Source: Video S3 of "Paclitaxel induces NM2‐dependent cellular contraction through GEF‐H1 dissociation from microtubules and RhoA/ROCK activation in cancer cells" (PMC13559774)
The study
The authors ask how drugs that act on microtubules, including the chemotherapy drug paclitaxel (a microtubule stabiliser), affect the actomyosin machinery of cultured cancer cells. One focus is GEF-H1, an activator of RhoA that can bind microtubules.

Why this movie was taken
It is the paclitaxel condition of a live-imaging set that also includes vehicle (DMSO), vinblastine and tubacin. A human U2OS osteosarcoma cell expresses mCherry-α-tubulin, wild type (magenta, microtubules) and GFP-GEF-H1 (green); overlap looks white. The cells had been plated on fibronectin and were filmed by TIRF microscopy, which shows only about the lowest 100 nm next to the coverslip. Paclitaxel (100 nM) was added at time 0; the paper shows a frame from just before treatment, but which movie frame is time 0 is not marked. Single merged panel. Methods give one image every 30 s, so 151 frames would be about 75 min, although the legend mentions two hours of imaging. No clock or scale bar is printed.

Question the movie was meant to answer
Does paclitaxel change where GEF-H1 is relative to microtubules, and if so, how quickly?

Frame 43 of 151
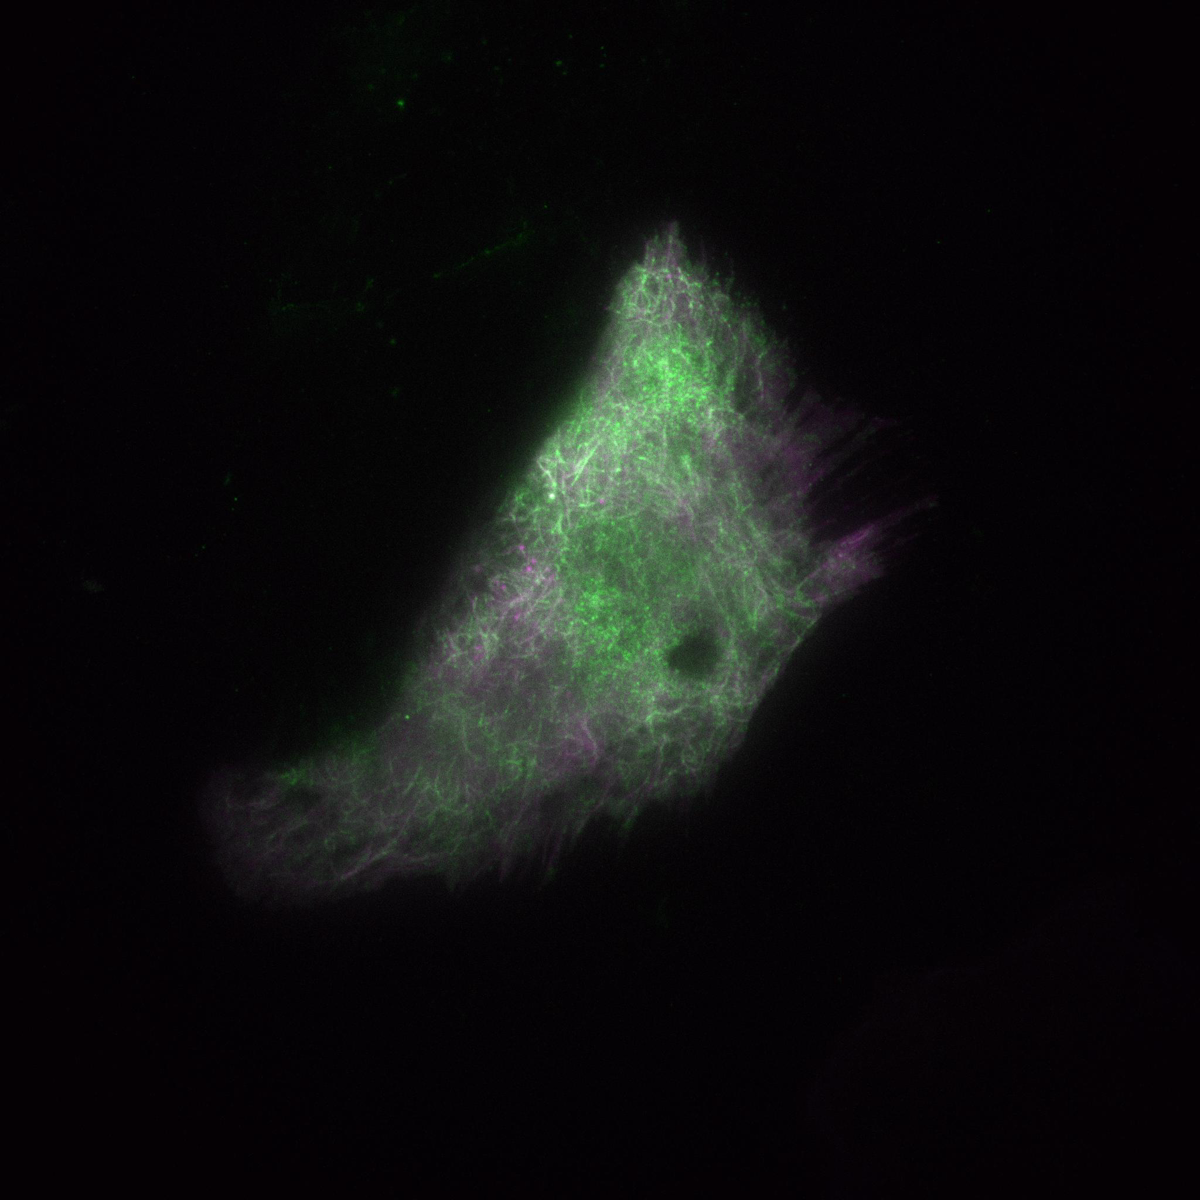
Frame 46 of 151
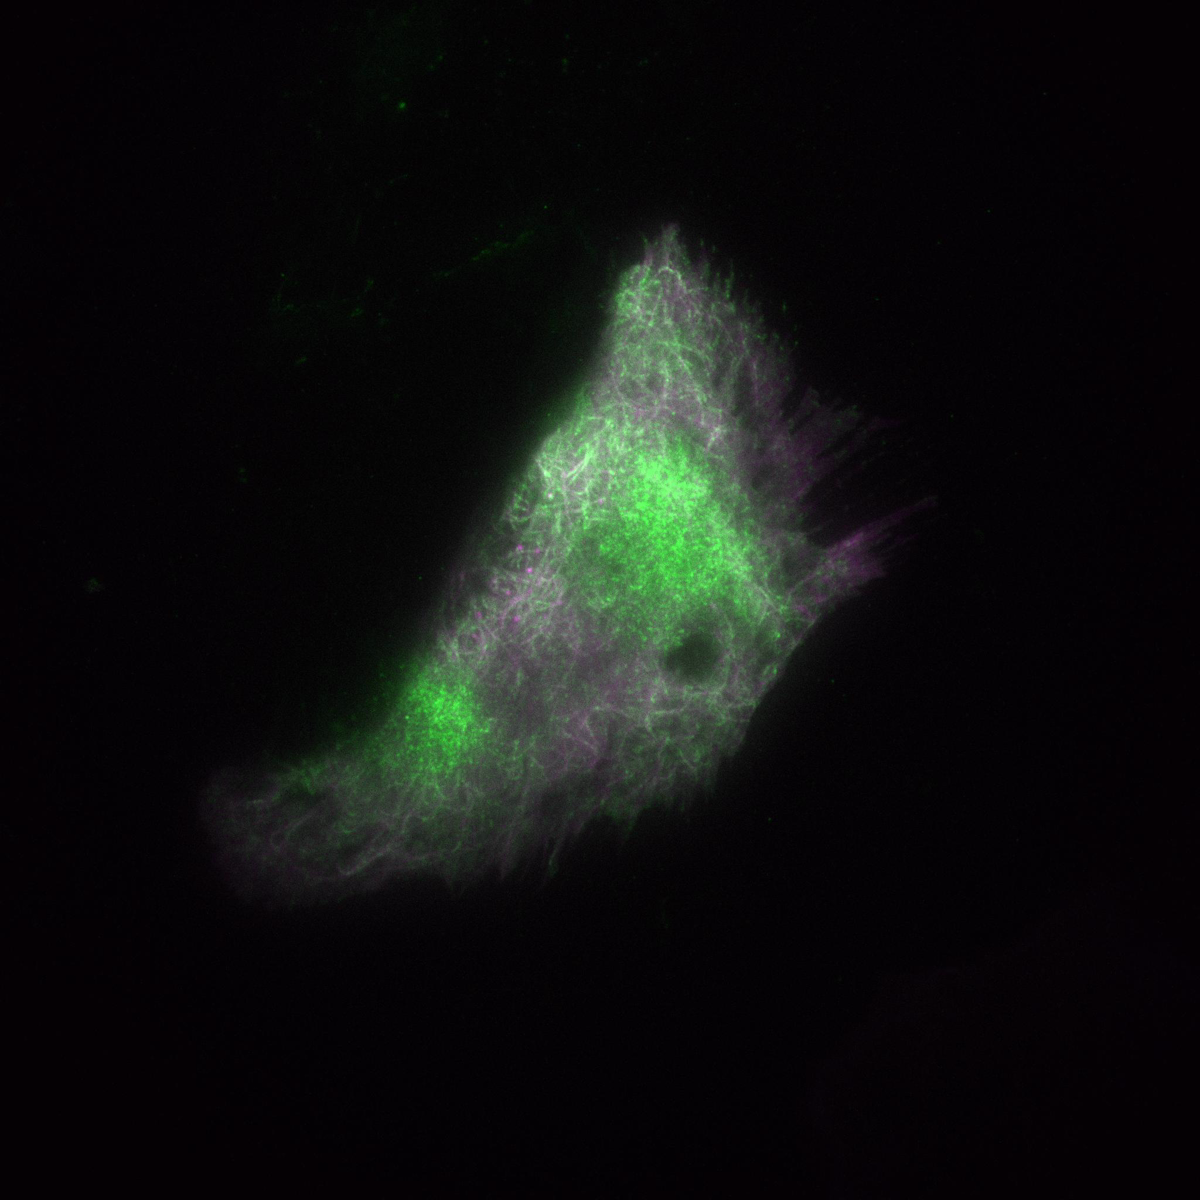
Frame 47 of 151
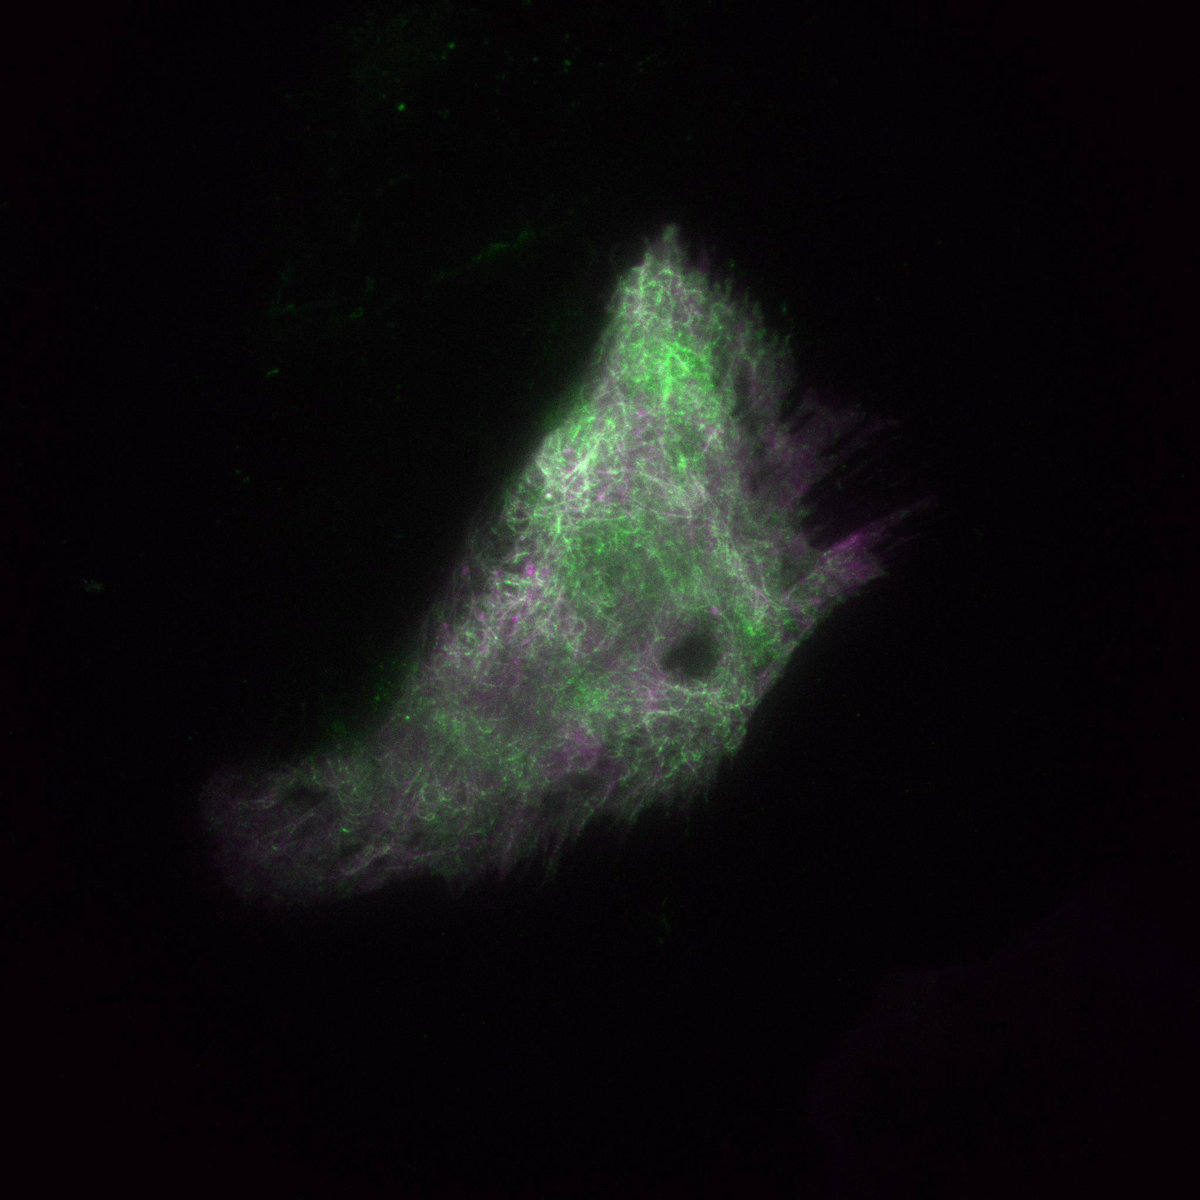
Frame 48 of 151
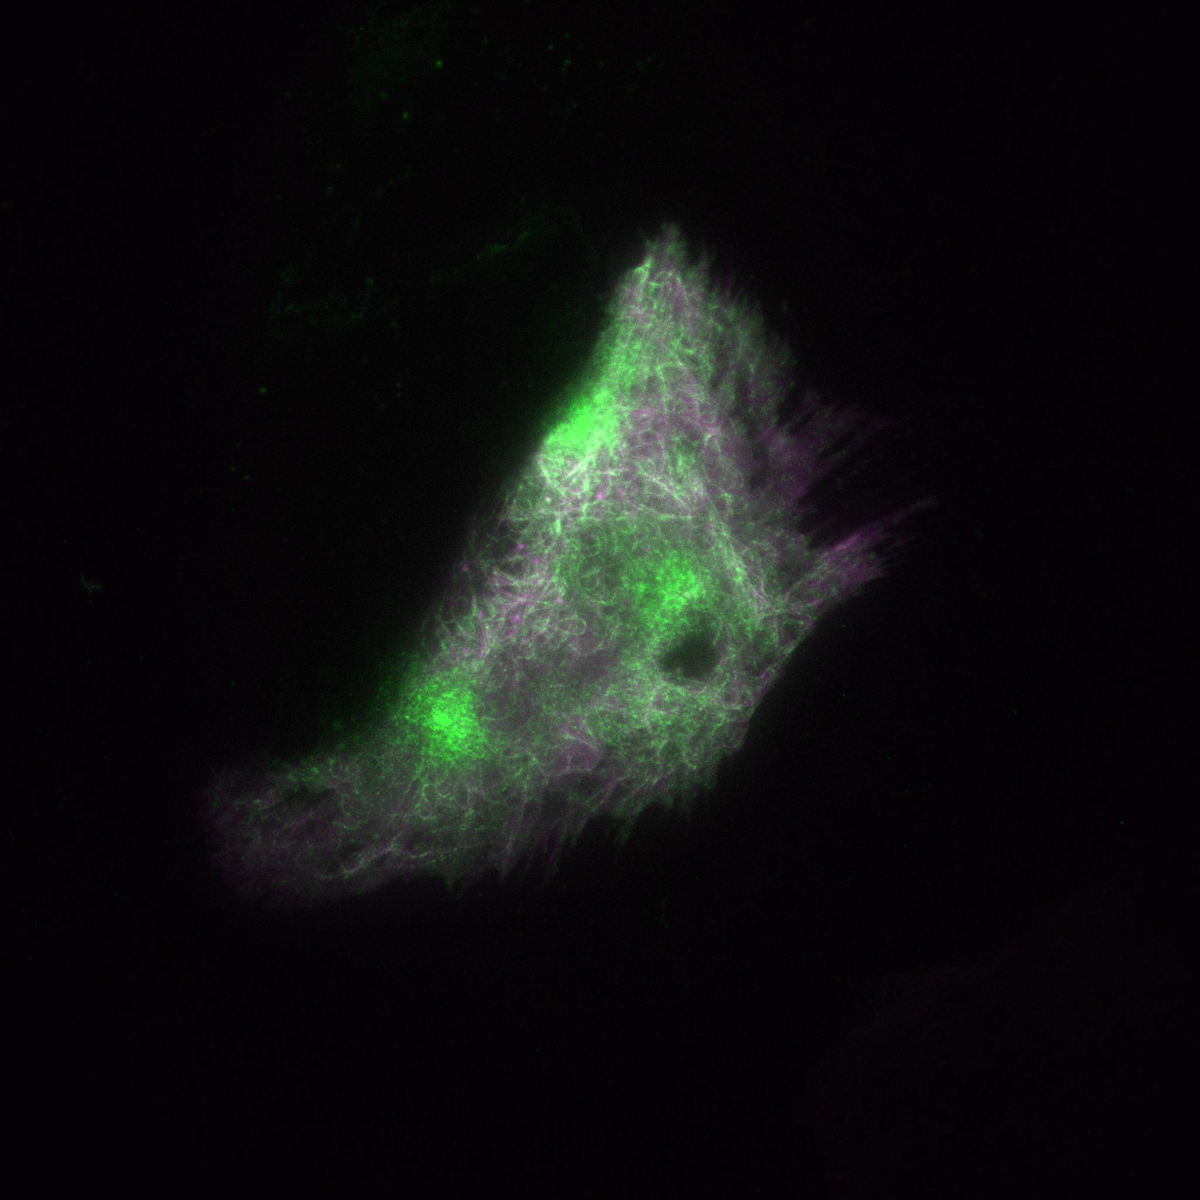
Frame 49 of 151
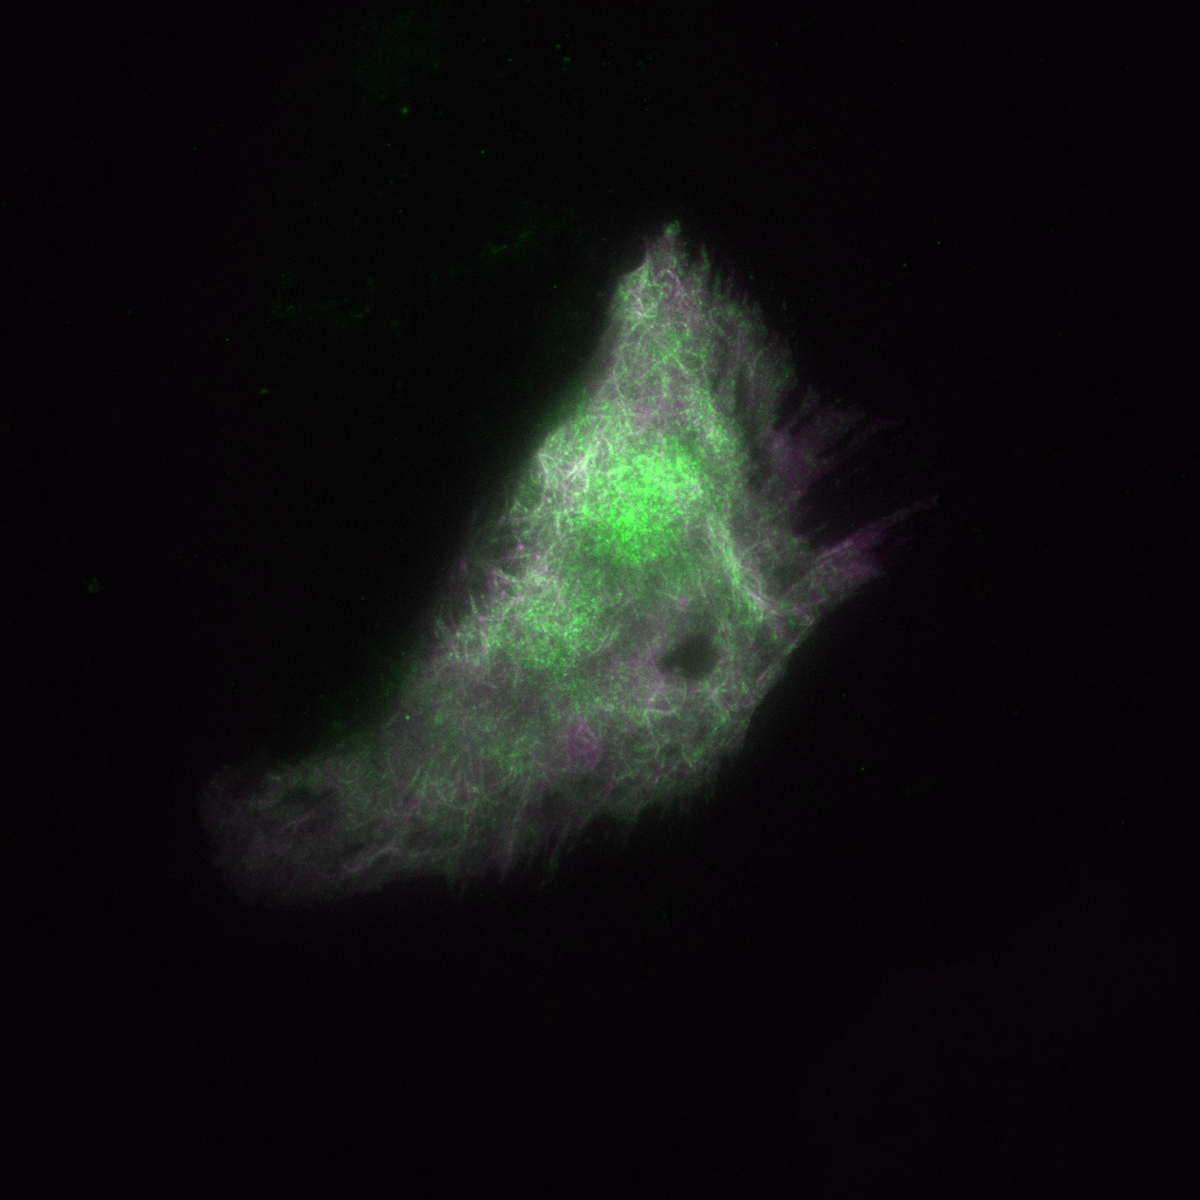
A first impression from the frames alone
Paclitaxel is followed by large, repeated GEF-H1 pulses at the basal cortex while microtubules persist. Frames: before the PTXL label (frame 30) GEF-H1 mainly traces filaments. From 36-37 grainy non-filamentous patches appear, and by 46 they span much of the body. They vanish within 30 s (46 to 47), uncovering intact, partly coated microtubules, and recur to frame 151. Tubulin shows no matching surge. Established: active Rho recruits GEF-H1 in U2OS cells, and extra free GEF-H1 strengthens Rho pulses. Inference: a stabiliser frees enough GEF-H1 to drive excitable cortical signalling without depolymerising microtubules. The background asks where GEF-H1 goes but does not predict an oscillating membrane pool.

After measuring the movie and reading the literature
Paclitaxel is followed by flashing GEF-H1 patches
In the one cell filmed with normal tubulin and paclitaxel, the RhoA activator GEF-H1 flashes in large patches at the cell base far more strongly after the drug than before, while the microtubules stay in place, but whether the drug causes this is untested.

First the limits. This is one cell (1 of 1 with normal tubulin and paclitaxel). The only other paclitaxel movie, with K40R tubulin, does not repeat it. Tests that would establish cause or mechanism (more cells, a vehicle cell that already pulses, a membrane marker, a Rho sensor) cannot be run here. The paper's figures were not available.

GEF-H1 activates RhoA and is held inactive on microtubules. In this cell it mostly traces filaments before paclitaxel. Afterwards large grainy patches flare at the cell base, vanish by the next frame, and recur to the end; filaments are visible again when a patch disappears. Patches rise from 5 of 29 frames to 87 of 111, and from 0.17 to 1.12 per frame. The median patch covers about 5% of the measured cell area and peaks 45% above local baseline. Tubulin in the same patches changes by -1.6%.

Several results cut against the first reading. The cell already pulsed: one pre-drug patch reached +82% (frame 21). The drug is followed by amplification, not a first appearance. Acquisition changed at the label, although fluctuation about doubles in each of three matched frame classes. Pulses last one frame and autocorrelation is weak, so no oscillation is shown. GEF-H1 also stays largely on filaments when pulsing starts: its correlation with tubulin is about 0.64 before, 0.62-0.65 just after and 0.55 late, a more gradual release than 'near-instantaneous'.

Among five other movies, only vinblastine shows the pulses, with similar patch size, height and rate per cell area. DMSO shows none in 121 frames, but never pulsed at baseline, so it is not a matched control. Tubacin and DMSO-K40R show none. The K40R paclitaxel movie has a different scale, so its silence is weak evidence either way.

The best explanation, about 0.7, is that paclitaxel frees GEF-H1 from surviving microtubules and this drives an excitable Rho network. The nearest opened paper shows that active Rho recruits GEF-H1 in U2OS cells and that nocodazole-freed GEF-H1 stimulates Rho pulses. Another shows taxanes releasing GEF-H1 within about a minute and activating RhoA. Pulses and amplification are seen here; drug causation, Rho activity and membrane attachment are inferred. Membrane movement exposing freed GEF-H1, or spontaneous strengthening, remain possible.

The source text reports release and cytoplasmic diffusion, not pulses. What is left as new is one cell in which a stabiliser, rather than a depolymeriser, is followed by strong GEF-H1 pulsing: a new case of a known kind.

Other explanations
(a) TIRF, focus or laser artefact: settings changed at the label and frames cycle by three. Against: patches are local, tubulin is flat in them, the rise is in all phases, and pulses occur before the change. About 0.05 as cause of the patches; it could add to the size of the change. (b) Basal membrane moving closer to the glass and exposing freed cytosolic GEF-H1: flat tubulin argues against it, but tubulin is filamentous, not an inert membrane or volume marker; vinblastine cannot separate it. About 0.1. (c) Spontaneous strengthening of baseline pulses in an overexpressing cell, or a medium-addition effect: baseline pulses exist, and the DMSO cell never pulsed, so it is not a matched control. About 0.15.

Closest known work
Nearest opened: PMC7710677 (Kamps 2020; passages). Same: U2OS, TIRF, Rho pulses stimulated by GEF-H1 freed with nocodazole or by a microtubule-binding-deficient mutant; GEF-H1 recruited by active Rho. Differs: microtubules destroyed or bypassed; no paclitaxel in passages found. PMC13751295 (Nat Cell Biol 2026; passages): taxanes release GEF-H1 in U2OS within about 1 min with microtubules kept, and activate RhoA by FRET in HT1080. Differs: spinning disc and averaged FRET, 10 uM in the release movie; no pulse, wave, burst or patch wording found; its movies not seen. PMC13646499 (passages): pulsatile Rho zones with GEF-H1 C53R, no paclitaxel passage found. Graessl 2017, cited in these, could not be opened (PMC5716289), so whether it tested taxol is unknown. PMC11966648: model, search listing only. Left as new: strong GEF-H1 pulses following a stabiliser, with microtubules present, in one cell.

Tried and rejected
Display or focus artefact (phase-matched test); bleed-through or thickness change as seen by tubulin (flat); duplicated frames and saturation. Rejected from the first reading: de novo onset after drug (baseline pulses) and oscillation (one-frame pulses, weak autocorrelation). First-pass red 'patches' in frames 31-36 came from a same-phase running median across the post-label change and vanish with a 15-frame window. With a 61-frame window small non-zero values appear elsewhere, including tubacin 0.012 and vinblastine 0.028 in their first 28 frames, which that window mixes with slow drift; DMSO stays <=0.0005. My first draft called vinblastine pulses more frequent; per 1,000 binned px it is 0.15 against 0.13 patches/frame, so about equal. One script failed on syntax.

